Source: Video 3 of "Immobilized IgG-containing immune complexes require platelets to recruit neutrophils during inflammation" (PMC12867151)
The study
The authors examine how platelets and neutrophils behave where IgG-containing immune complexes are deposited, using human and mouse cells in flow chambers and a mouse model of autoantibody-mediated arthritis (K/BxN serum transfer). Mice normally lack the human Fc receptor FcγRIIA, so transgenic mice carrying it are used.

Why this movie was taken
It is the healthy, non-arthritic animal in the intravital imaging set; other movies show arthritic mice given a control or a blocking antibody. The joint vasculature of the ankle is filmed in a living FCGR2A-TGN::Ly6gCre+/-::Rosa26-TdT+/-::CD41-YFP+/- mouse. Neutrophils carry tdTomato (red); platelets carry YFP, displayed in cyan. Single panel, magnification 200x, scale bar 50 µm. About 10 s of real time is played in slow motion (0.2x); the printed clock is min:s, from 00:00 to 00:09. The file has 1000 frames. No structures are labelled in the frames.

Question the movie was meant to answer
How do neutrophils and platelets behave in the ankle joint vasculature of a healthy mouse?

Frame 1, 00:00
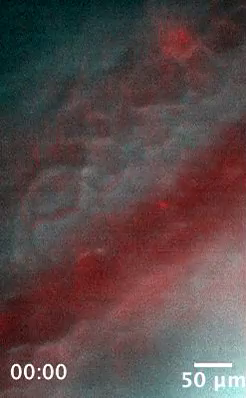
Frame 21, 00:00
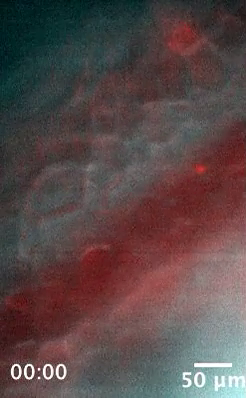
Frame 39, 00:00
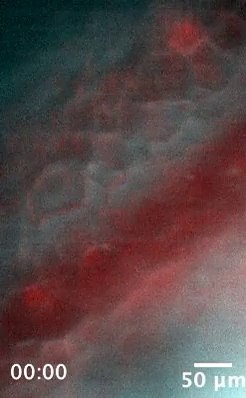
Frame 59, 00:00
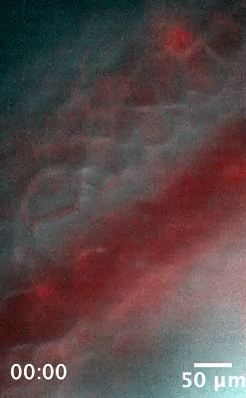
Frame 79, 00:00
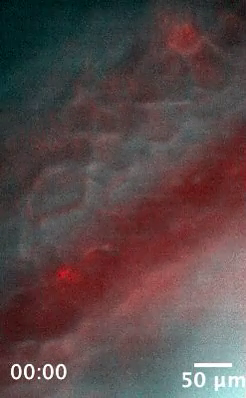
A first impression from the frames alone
Slow neutrophils start blurred and sharpen before release, as if entering from side vessels. Seen: the slow cell on the curved-edge side is a diffuse tdTomato body while it creeps (about 115-150 µm/s), then becomes compact and runs at about 600 µm/s. On the opposite side, one body appears outside the main lumen around frames 371-428, climbs at a steeper angle than the venule axis, then holds, sharpens and leaves. A later cell is likewise blurred, then compact, near the same place. Several faster cells in the main lumen look compact. Inference: the slow cells may be leaving small tributaries or another depth and joining the stream, so the slow phase may reflect capillary fit and merging streams rather than selectin rolling. Established: postcapillary vessels join venules, and leukocytes often marginate there. The background does not address this, and it would change how slow cells are counted as baseline rolling.

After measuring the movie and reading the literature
Some slow neutrophils arrive from a side route
In one healthy mouse ankle, two of the four slow neutrophils reach the filmed vessel by a bent side route that at least one fast cell also takes, and their blur follows depth and position better than speed; why they are slow remains untested.

What cannot be tested here comes first: no vessel wall is labelled, there is no depth stack, and no adhesion molecule is blocked in this healthy animal. Cause is therefore inferred.

The observation holds. In this ten-second clip four neutrophils move slowly while most cross at about 1,000-2,000 µm/s; a matched filter finds roughly 13-15 fast crossings in the main lumen and none in the reversed direction at z>3. Three of the four slow cells are blurred first and sharp before they leave.

On the lower margin, a side entry is well supported. One slow cell creeps outside the dark lumen for 0.7 s, shifts about 52 µm inwards in 40 ms, holds again, sharpens and leaves. A second follows the same bent route and pauses at the same place. At the strict threshold four cells mark this entry and none of four control boxes does; a fifth cell, at frame 249, is no stronger than the control events. Three nearby main-lumen cells run straight. A small branch, perhaps at another depth, is the simplest account. The upper slow cells stay in one wall lane, so the idea covers two of four slow cells, not all.

Whether the route causes the slowness is open. For it: three of five side-route cells hold or creep outside the lumen, against two slow among eleven fitted main-lumen cells, a difference that is not significant (p=0.24). Against it: one clear cell goes through at over 2,000 µm/s, and both slow cells remain slow after reaching the wide lumen. Brief wall interaction is slightly favoured, on thin evidence.

Blur does not mark slowness. The curved-edge cell starts blurred and slow, then runs sharp, but slows again to 140 µm/s while sharp; the first cell is slow and compact. In the upper lane three of six fitted fast cells are strongly blurred upstream and two are sharp. Width follows position more closely than speed in the three sharpening tracks, although the two are confounded and one outside segment shows only weak trends. Out-of-focus depth, expected in widefield imaging, is enough. Breathing does not coincide with the inward shifts.

The paper says rolling was almost never seen in controls, plots the healthy level near zero, and defines rolling by a cell staying in place over two frames, with no rule on side vessels or focus in the passage read. All four cells would probably qualify. Slow, marginated leukocytes at vessel entries are known (PMC6008471). What is left is a single-field caution for counting baseline rolling, not a mechanism.

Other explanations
1) The route causes the slowness (narrow fit or low flow at a confluence): about 35%. For: 3 of 5 side-route cells hold or creep outside the lumen (f369-437, f640-735, f819-833), against 2 slow of 11 fitted main-lumen cells (Fisher p=0.24); a matched filter finds roughly 13-15 distinct fast lumen crossings with 0 in the reversed-direction null at z>3, which makes the contrast larger, still suggestive only. Against: f915 covers (142,336)->(160,302) in 20 ms, over 2,000 µm/s, so the route is not always tight; two overlapping branches could evade this.
2) Slow in xy only because the cell rises towards focus: about 10%. At NA 0.5 the blur change suggests some tens of µm over about 0.6 s, still slow in 3D (geometric inference, not calibrated).
3) Breathing or focus shift: under 5%; the inward shifts (f437-441, f731-743) fall between breaths (about f415, 478, 709, 787).
4) No branch, only a bulge of the same lumen at another depth: about 20%; walls are unlabelled.
5) Two different cells at f437-441: about 10%; the body fades at (143,331) and appears at (162,297) 40 ms later.
6) Slow equals blurred: rejected as a rule.

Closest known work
PMC6008471 (opened) is nearest: adhesion is maximal at the capillary-to-postcapillary transition, and erythrocytes push leukocytes to the wall with slow rolling at expansions. Same: slow cells at a vessel entry. Different: inflamed pial vessels and microchannels, arrest. Left as new: one example in a healthy mouse ankle, with a consequence for counting baseline rolling.
PMC4928115 (abstract only): microjumps of rolling neutrophils when tethers break; in vitro, and the 52 µm shift here is one event.
PMC6828708 (abstract only): neutrophils adhere at distinct microvascular sites in inflamed tissue.
PMC12126238 (abstract only): neutrophil deformation in narrow lung vessels; analogue of the narrow-fit rival.
Nine searches found no closer report; they cover only openly licensed titles and abstracts.

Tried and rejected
Slow=blurred as a rule: rejected. A tributary for the upper-wall cells: no evidence (0 of 2). Breathing: timing does not fit. Side entry in videos 4 and 5: none clear. Shifted-path kymographs were a poor control because they overlap the lower lane; the box test replaced them, and its null is not zero at low thresholds. In a check the same cells trigger neighbouring lower boxes, so intervals are not cells. The matched filter lists one cell in more than one lane (for example f95/103, f901-915), so its count is approximate. My first draft used f915 to say the route does not cause slowness; with 3 of 5 cells holding, I narrowed that.

